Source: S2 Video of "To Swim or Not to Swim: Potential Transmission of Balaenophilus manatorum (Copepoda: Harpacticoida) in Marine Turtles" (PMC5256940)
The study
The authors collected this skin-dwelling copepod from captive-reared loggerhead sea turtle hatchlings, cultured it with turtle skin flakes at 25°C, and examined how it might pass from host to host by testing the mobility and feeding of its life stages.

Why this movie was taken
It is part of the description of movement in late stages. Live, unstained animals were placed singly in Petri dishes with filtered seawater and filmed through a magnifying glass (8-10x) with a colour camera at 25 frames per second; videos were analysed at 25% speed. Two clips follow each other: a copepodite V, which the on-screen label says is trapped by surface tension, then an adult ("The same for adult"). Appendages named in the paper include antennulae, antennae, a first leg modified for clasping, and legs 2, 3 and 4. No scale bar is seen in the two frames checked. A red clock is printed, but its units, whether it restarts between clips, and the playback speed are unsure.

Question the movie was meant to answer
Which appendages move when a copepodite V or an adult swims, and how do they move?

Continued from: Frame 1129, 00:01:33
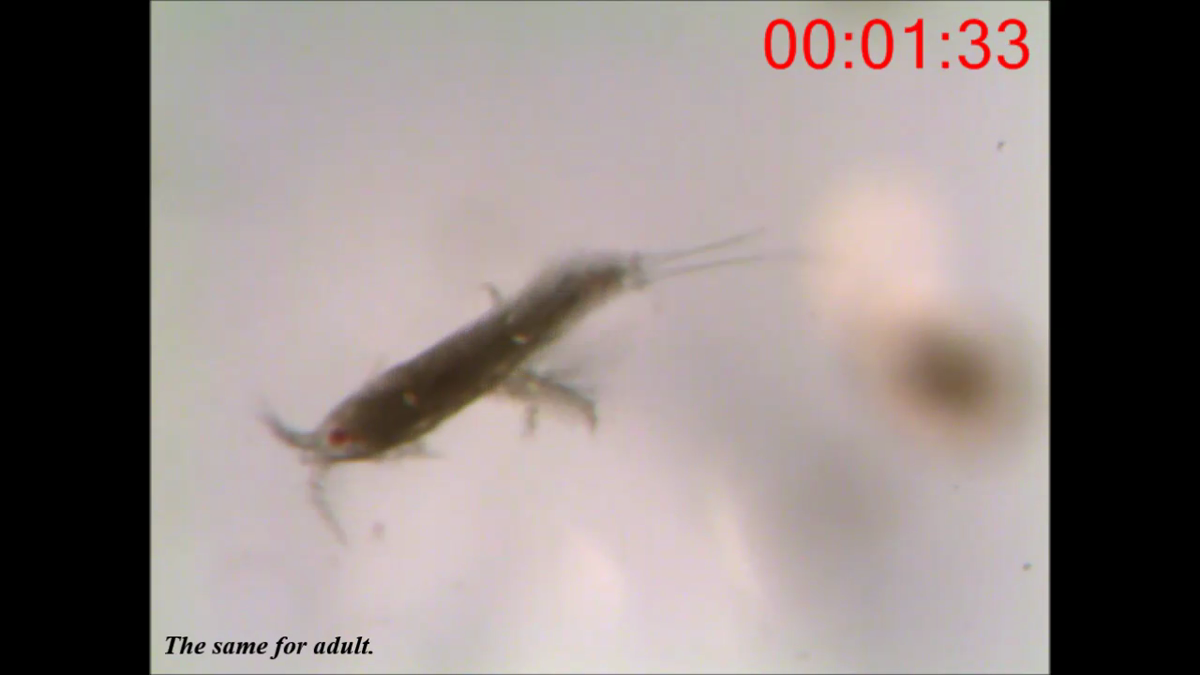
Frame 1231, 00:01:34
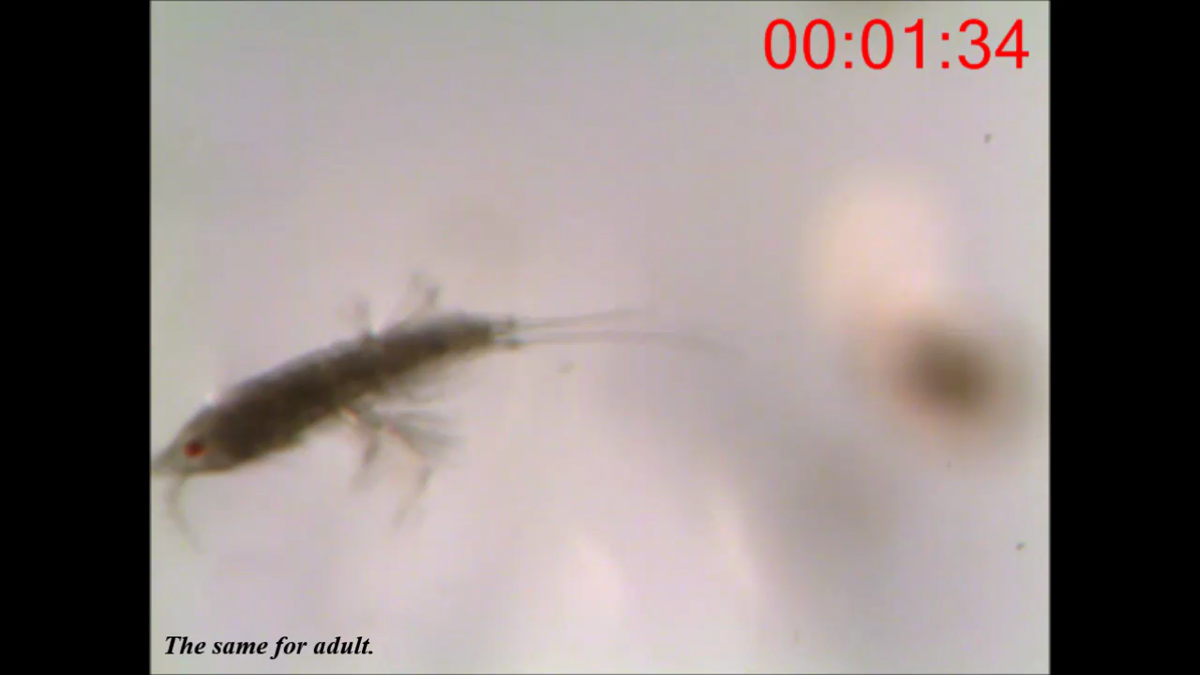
The adult goes from a near-pause back into rowing, gaining about 0.4 body lengths on the distant debris, mostly in the second half. It first rolls more level, so its slim rear trunk shows between setal fans swept back on both flanks, while its head swings by roughly 13°. A particle beside the head drifts the same way while distant debris barely moves, so the animal is probably dragging nearby water or surface film along. Part of its advance may therefore be shared drift.

One hooked clasping leg alternates between swept back and held away from the fan, while the opposite fan stays folded back with its setae spreading. This fits small, one-sided repositioning or strokes missed between views. Finally limbs blur on both flanks and two branches swing outward opposite the hooked limb, supporting a left-right pair. The trunk bends toward the hooked limb's side.

The front projection on one flank stays short until the last beat, but a thin limb at the same level on the opposite flank repeatedly stands out and folds back, about when the clasping leg is held out. These are probably the two maxillipeds; movement without a matching surge suggests little propulsive role. The antennules remain spread while in view.

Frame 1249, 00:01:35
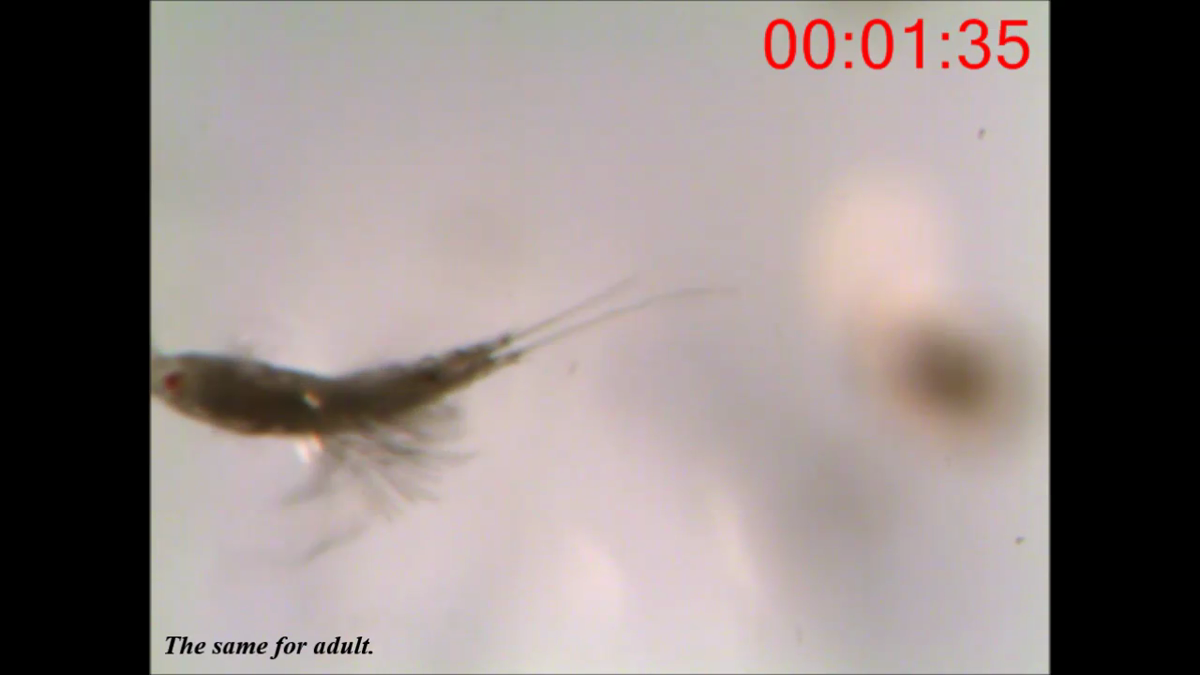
The adult goes through one fold-and-spread cycle of its legs while reversing the bend of its trunk, so the effort turns it more than it drives it forward. The limbs splayed out at the start first fold back into a compact fan and the head edges ahead. Net progress past the debris is then only about a twentieth of a body length.

The trunk straightens, then arches the opposite way, swinging the front half by roughly 30° and the caudal setae along with the tail. The flank with the legs goes from concave to convex, probably as opposing trunk muscles take over. As this bend forms, the clasping first leg reaches outward and forward on a single stalk that forks into bent-tipped branches, well clear of the fan behind, whose setae spread widely. This fits recovery before another power stroke; the forked limb then blurs.

The opposite limbs nearly vanish, so the animal has probably rolled side-on. The stalk now seems to leave slightly ahead of mid-trunk, as expected for the first leg, although bending and rolling shift its apparent base. The antennules leave view and cannot be timed.

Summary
Late-stage *Balaenophilus manatorum* rows with bristly trunk legs, which probably spread their setae to push water backward and fold them to recover. Copepodites IV and V and adults are reported to swim fast and directionally, enough to switch hosts over short distances (PMC5457584), but here the surface film holds the animals back.

The copepodite V pauses with its legs folded back (00:00:08–00:00:09), then rows head-first with matched left and right legs (00:00:10–00:00:14). It bursts from near-stillness at 00:03:52, keeps advancing at 00:03:54, and rows again from 00:04:52 to 00:04:58. It covers at most about one body length per clock unit, while a copepodite V swimming directionally in the companion S3 movie covers about four within one. The film therefore slows it severalfold without stopping it, unless the individuals differ.

The adult's clock restarts. It kicks without net gain up to 00:00:16, makes slight headway at 00:00:18 and advances about half a body length by 00:00:20. From 00:01:30 to 00:01:34 it alternates short bursts with slow, spread or folded postures, and at 00:01:35 it mostly turns.

In both stages the trunk bends and straightens, probably steering, while the copepodite's caudal setae trail passively. Long clock gaps leave the adult's identity between episodes unconfirmed.

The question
The movie answers this partly. Setal fans, probably legs 2–4, swing between folded and outstretched positions, often as matched pairs (copepodite 00:00:10–00:00:14), and advance accompanies their blurring (00:03:53, 00:00:20, 00:01:33). The forked, hooked limb just ahead of them also swings as a pair. It is probably clasping leg 1, which carries claws on both branches (PMC10383839), and it keeps partly separate time: it stays out when fans and antennules have already moved (00:03:52, 00:00:11–00:00:17). Antennules fold at the start of such bouts in both stages, but stay largely spread during other rowing (00:00:10–00:00:12, 00:00:19–00:00:20, 00:01:30–00:01:32). A hooked front limb, probably the maxilliped, moves without clear thrust.

Antennae could not be followed. Stroke frequency, order among legs 2–4 and power-stroke direction are unresolved.

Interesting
1. Both stages show two kinds of effort: kicks with antennules folded and fans swept off the flanks, and rowing with antennules spread. The adult's folded kicks gained nothing (00:00:11–00:00:16), whereas spread rowing carried it forward (00:00:20). Folding may streamline a fast start that the film defeats. The two patterns are fairly clear; their function is a guess. High-speed video of submerged animals, with antennules immobilised in some, would test it.

2. The adult's body shortens in view by up to about 30% in its strongest kicks (00:00:13–00:00:17), and its trunk later bends and reverses, swinging the front half by about 30° with little advance (00:01:35). Flexion may both power kicks and steer. The shape changes are clear; whether the body bends or pitches, and why, is not. Two-camera tracking could separate flexion, pitching, rolling and uneven strokes.

3. The adult's progress varies from none (00:00:16) to about half a body length (00:00:20) while its limbs keep beating. Film drag, cancelling strokes or a change of stroke could explain this. The variation is clear, its cause is not. Comparing the same animals at the surface and submerged, with particle tracking, would show how much thrust is lost.

